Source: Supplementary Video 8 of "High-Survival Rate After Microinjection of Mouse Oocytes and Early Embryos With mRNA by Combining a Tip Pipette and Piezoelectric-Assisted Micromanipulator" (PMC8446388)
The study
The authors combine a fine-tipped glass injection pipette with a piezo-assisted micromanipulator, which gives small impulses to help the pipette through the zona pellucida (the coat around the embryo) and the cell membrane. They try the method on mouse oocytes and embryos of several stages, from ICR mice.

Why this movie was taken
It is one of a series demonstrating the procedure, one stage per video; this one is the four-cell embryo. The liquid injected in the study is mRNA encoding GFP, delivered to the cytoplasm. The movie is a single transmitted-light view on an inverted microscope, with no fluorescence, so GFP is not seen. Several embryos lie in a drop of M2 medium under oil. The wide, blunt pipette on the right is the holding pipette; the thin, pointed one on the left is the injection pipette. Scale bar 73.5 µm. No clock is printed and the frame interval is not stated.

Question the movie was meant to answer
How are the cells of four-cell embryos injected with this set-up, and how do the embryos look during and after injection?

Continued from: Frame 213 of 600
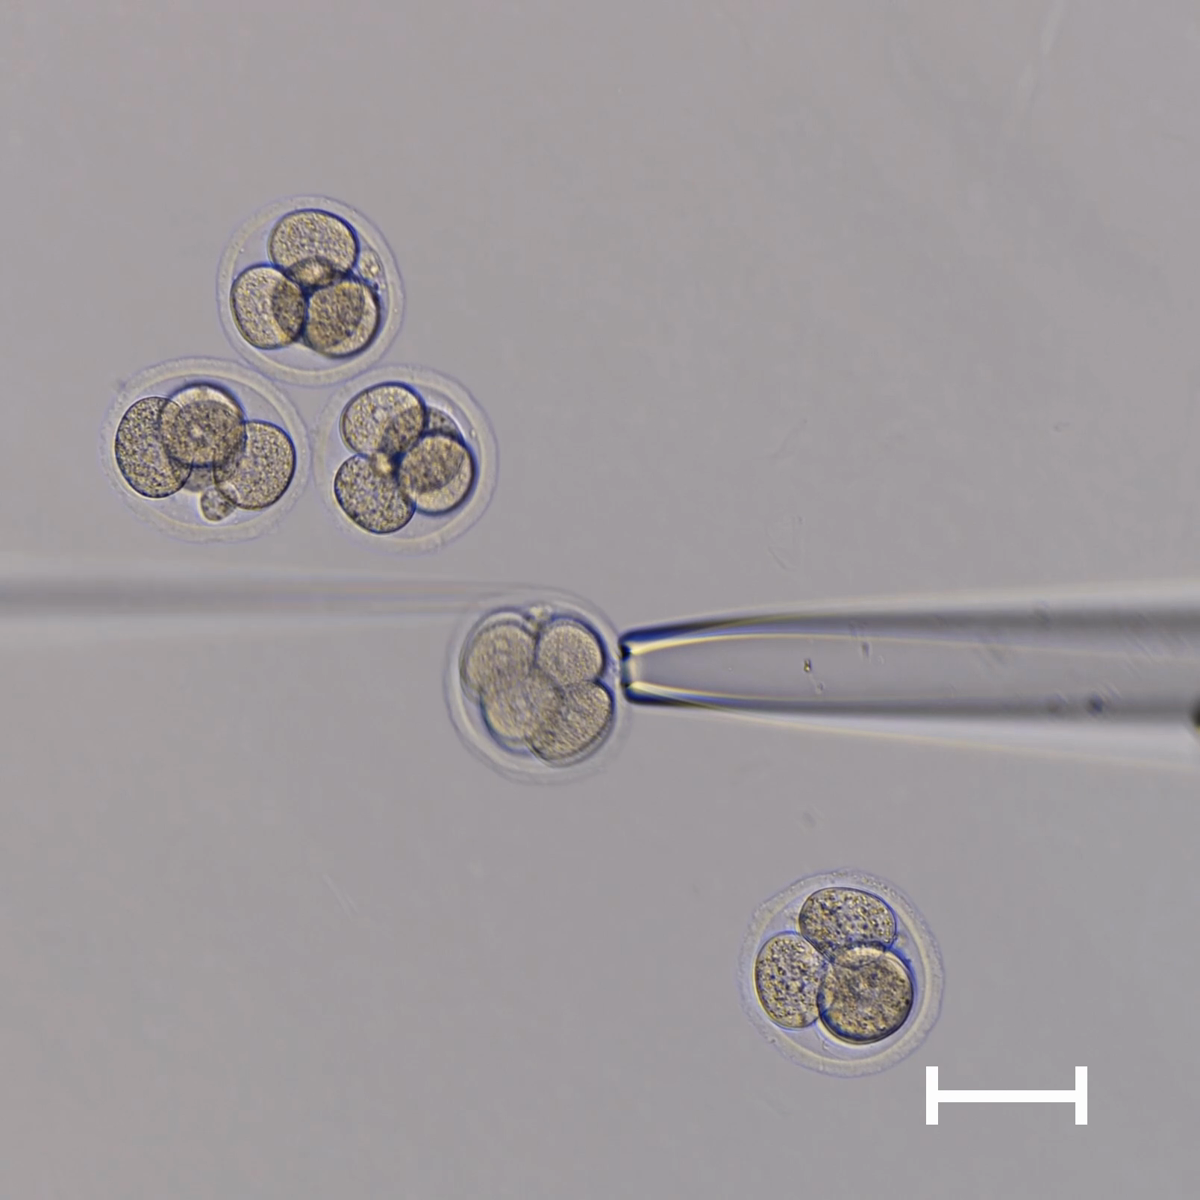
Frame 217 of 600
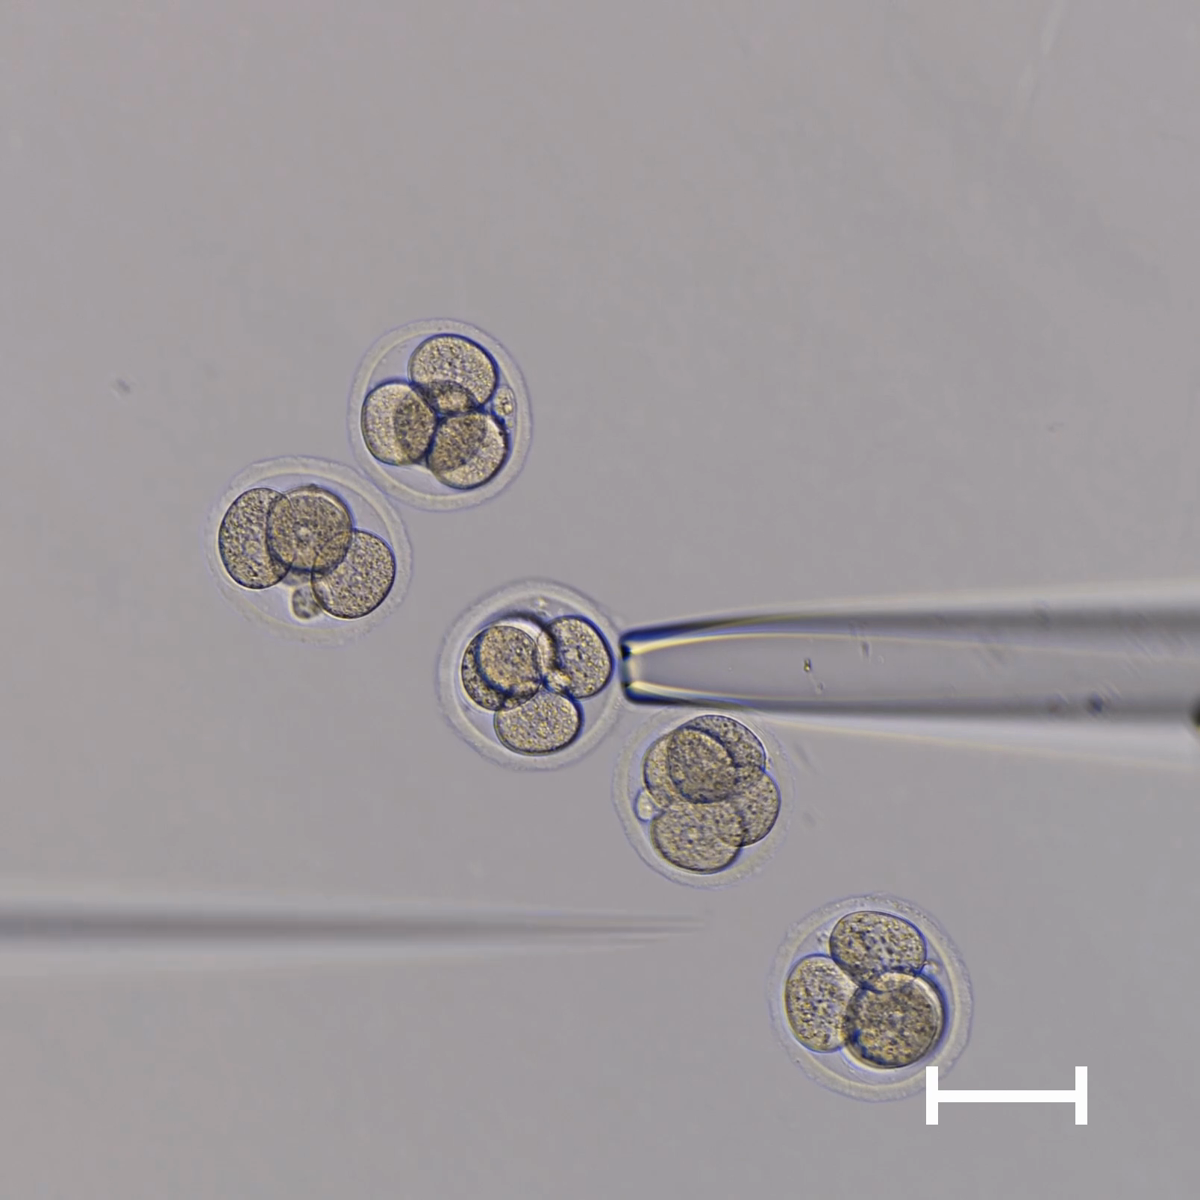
The second embryo comes off the holding pipette with its cells apparently intact, and an untouched third embryo takes its place. Now at rest just below, the second embryo again shows round, sharply outlined, granular blastomeres, which supports motion or defocus rather than damage as the cause of its earlier soft outlines. No cell has swollen, cleared or leaked, so any puncture in the targeted blastomere has probably sealed, though delivery is still unproven. Its small polar body or fragment has moved from the top to the left side and its cells overlap again, so the embryo has rolled inside its coat's protection.

The third embryo also turned on the way, its overlapping pair of cells shifting from right to left, without its cells separating or flattening together. It now offers a fresh uninjured baseline, with the injection pipette well away. The first embryo and the two still waiting are displaced but keep their cell arrangements, and the first shows no delayed lysis.

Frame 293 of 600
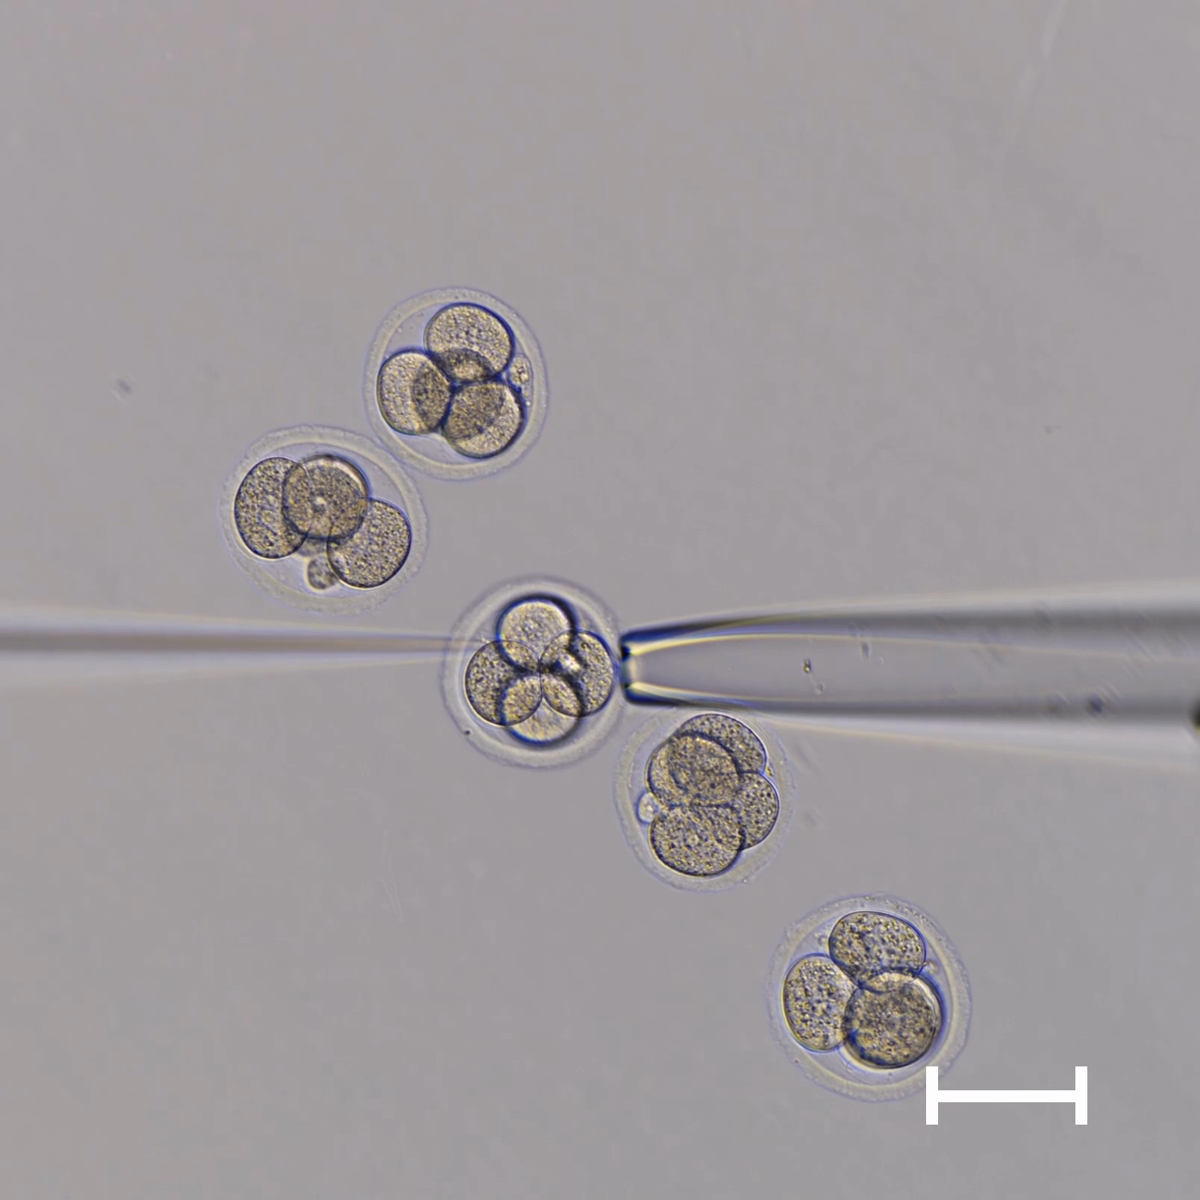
The third embryo has been rolled to spread out its four blastomeres, and the pipette has now crossed the zona and is pressing on the upper one, with no sign yet that its membrane is breached. Most of the turn came early: the overlapping pair gave way to an upper, a left, a right and a lower cell, the lower one partly overlapping its two neighbours. The tip then worked at the coat's upper edge, where its contact briefly flattened the side of the upper cell and gave only a small further roll. It dropped to the left side, paused outside, and passed through the coat level with the border between the upper and left blastomeres.

Since then the upper cell has been pushed 5–6 µm toward the holding pipette and overlaps the left cell less, while the left cell has hardly moved. The upper blastomere is therefore the likely target, and its cortex is bearing the load of the tip without leaking.

The zona shows no more than a shallow dent around the tip, so piezo impulses are probably cutting it locally again. The two embryos already handled remain rounded, without swelling or lysis, so the second one's short-term survival now also holds.

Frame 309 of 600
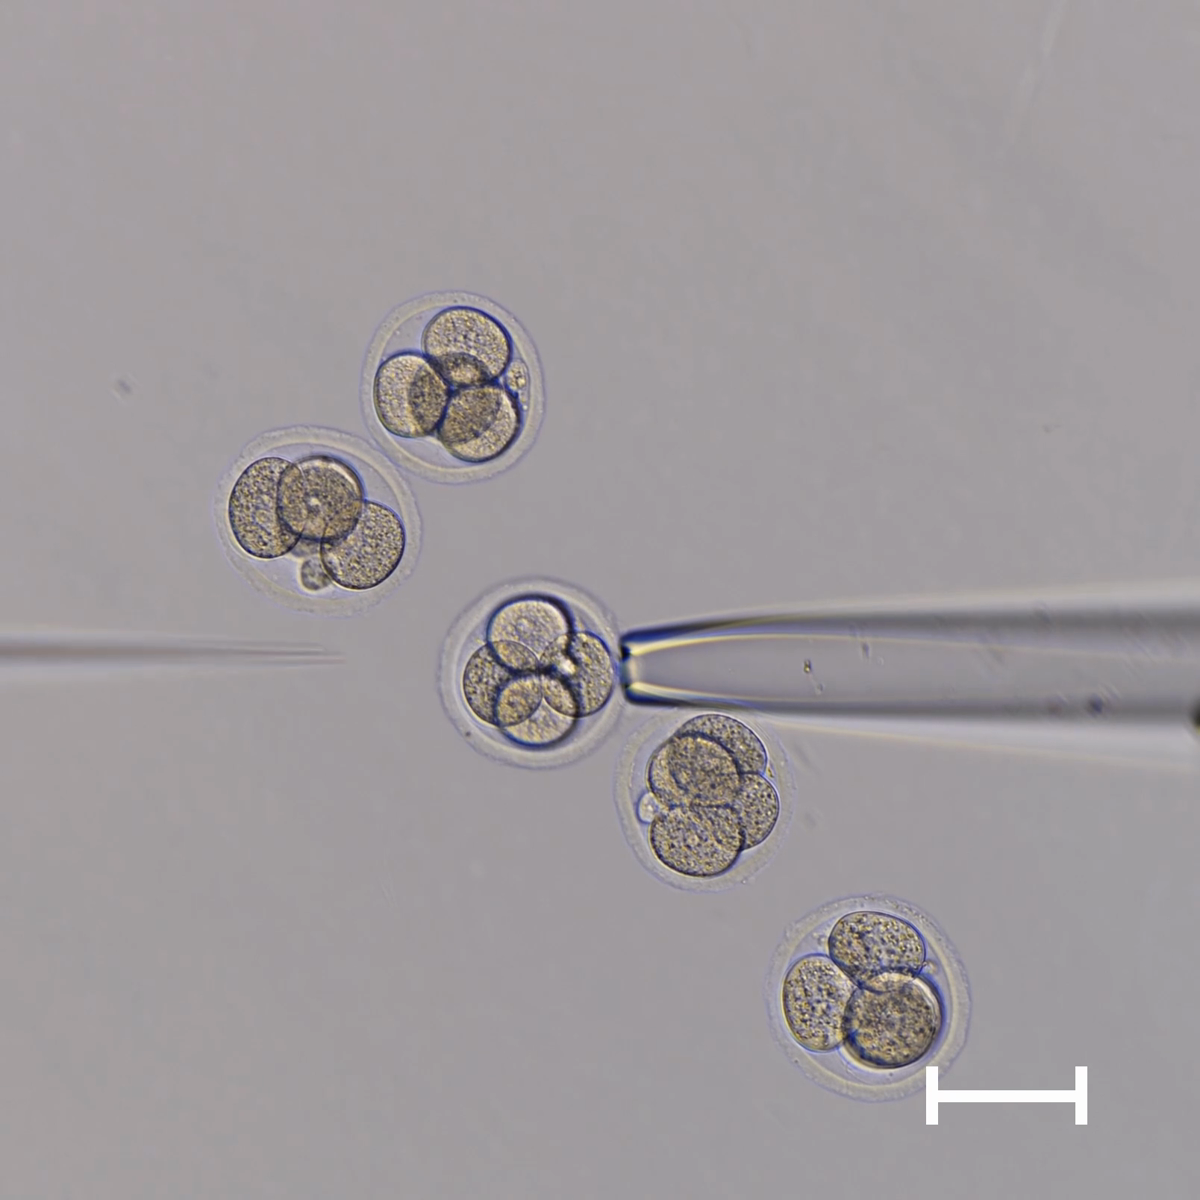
The upper blastomere of the third embryo is probably breached and injected here, and it comes through withdrawal of the pipette without visible injury. For most of the interval the tip keeps the cell pushed aside. Then, with the shaft still in place, the cell's edge slides back about 4 µm toward the pipette and its granules rearrange abruptly. The right cell's granules stay put and the left cell's change far less, which points to a sudden breach and flow of fluid inside the upper cell rather than a shift of the whole embryo. The injected volume cannot be measured, and mRNA is not visible.

The tip then leaves quickly. The upper cell rebounds the rest of the way and again overlaps the left cell, an elastic return after the push rather than increased adhesion or compaction, which would flatten the contacts. Its pale nucleus with a central spot is clear once more. Both cells are rounded and granular, with sharp edges and no leakage into the perivitelline space, so the wound has probably closed. The coat kept its round shape throughout, and the second embryo resting below still shows no delayed swelling or lysis.

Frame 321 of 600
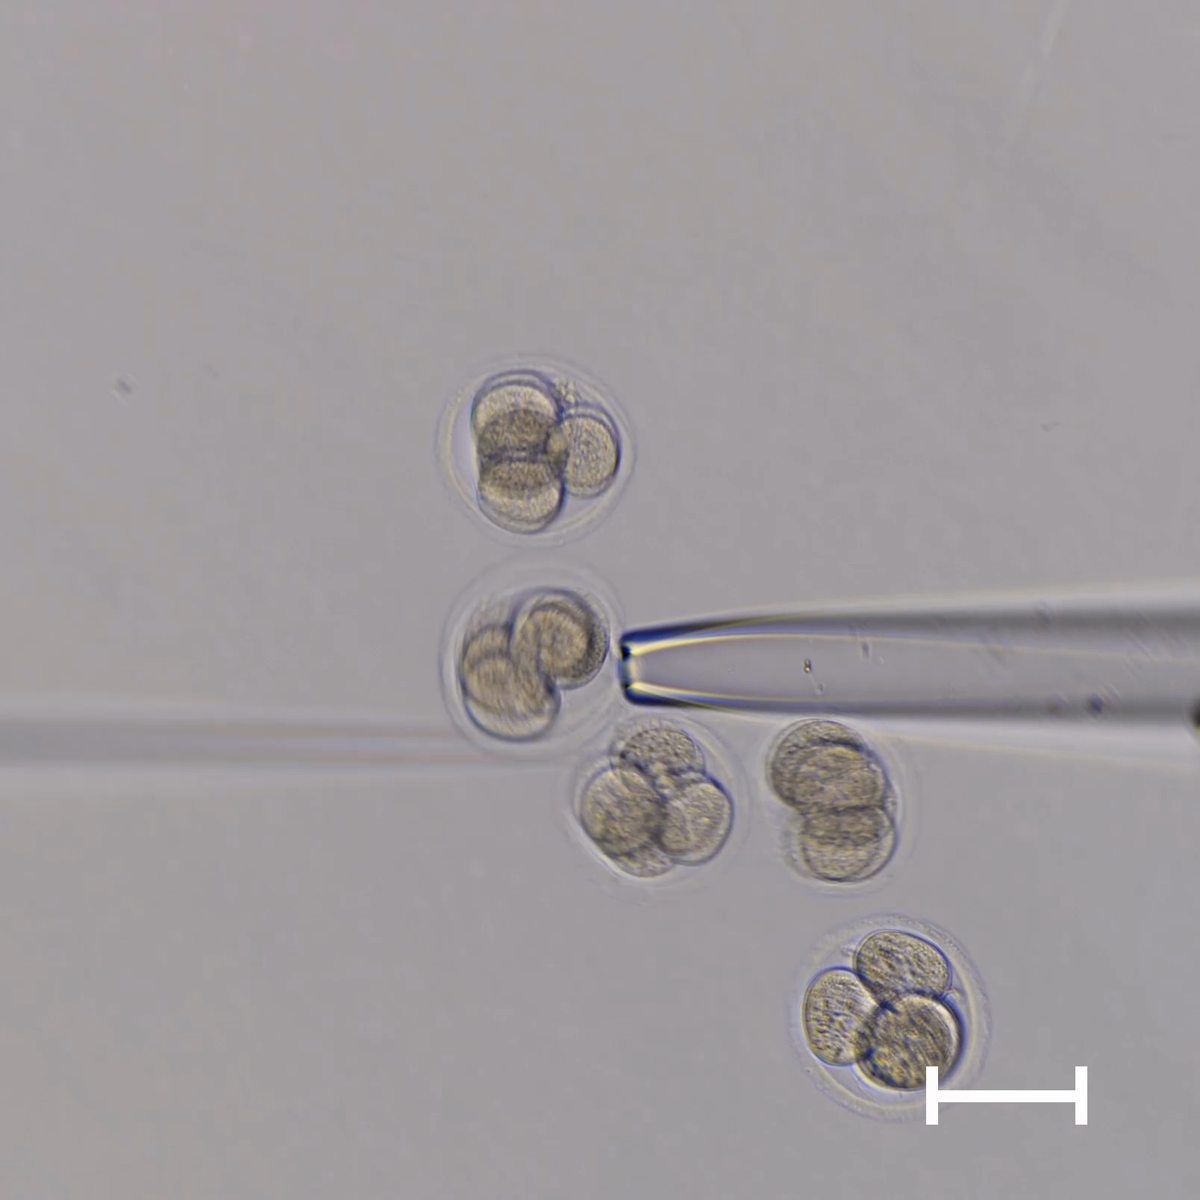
The third embryo leaves the holding pipette as a unit and a fourth, untouched one takes its place, again with the zona carrying the handling force. The injection pipette first rises, nudging the two waiting embryos aside, then presses on the third embryo's upper side. That embryo shifts only slightly down, its blastomeres keeping their arrangement, before the quick exchange.

Just below, it now shows an upper, a left and a right cell with a fourth partly behind them, so it rolled on release. None has collapsed or emptied, so any membrane wound has apparently held, though motion blur would hide a small leak. The second embryo, pushed farther right, has turned to show overlapping pairs, while the first keeps its cell pattern; neither shows delayed lysis.

The newcomer's blastomeres look elongated and doubled because it is still moving, so this is not compaction or division. It has probably not yet been oriented for injection.

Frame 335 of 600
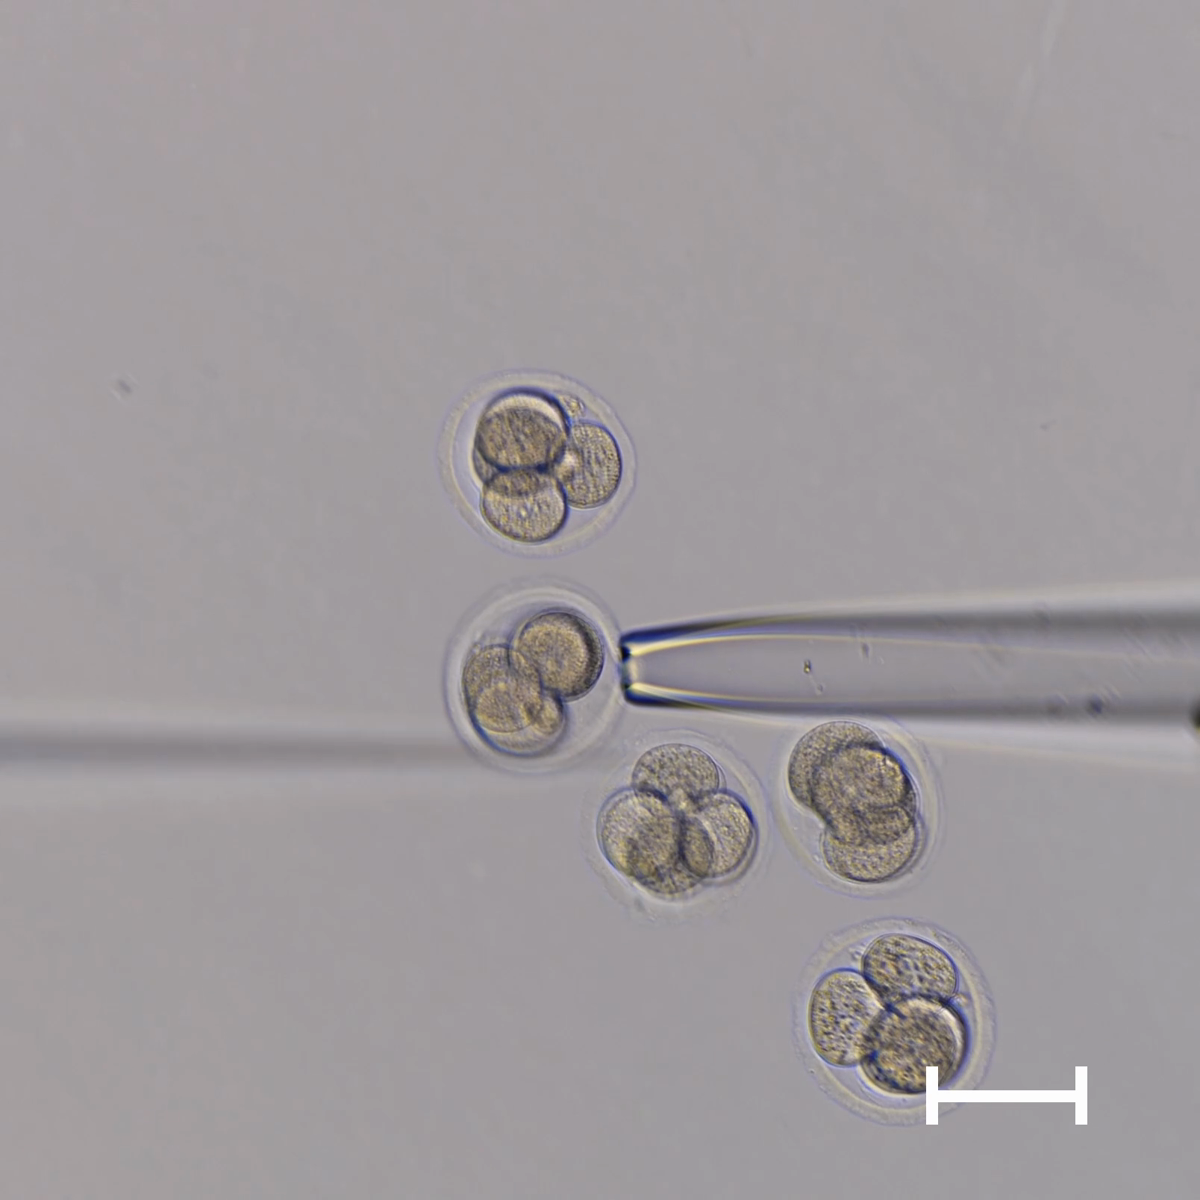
The fourth embryo comes to rest uninjured at the holding pipette, giving another baseline before injection. Once it stops, its blastomeres are round and granular: one lies beside the holding pipette, and the others overlap on the far side with a small body, probably a polar body, among them. Motion blur therefore explains its earlier elongated, doubled look. The injection pipette drops away, rises to the embryo's level and returns toward its lower edge, mostly out of the cells' focal plane, so there is no sign of entry. The overlap is nearly unchanged; the slight late softening looks like renewed movement, perhaps the start of rolling.

The third embryo, now still, shows all four cells with sharp edges and clear perivitelline space. The leak that blur might have hidden is not apparent, strengthening the case for resealing if a membrane was pierced. The second embryo also shows no delayed swelling or lysis.

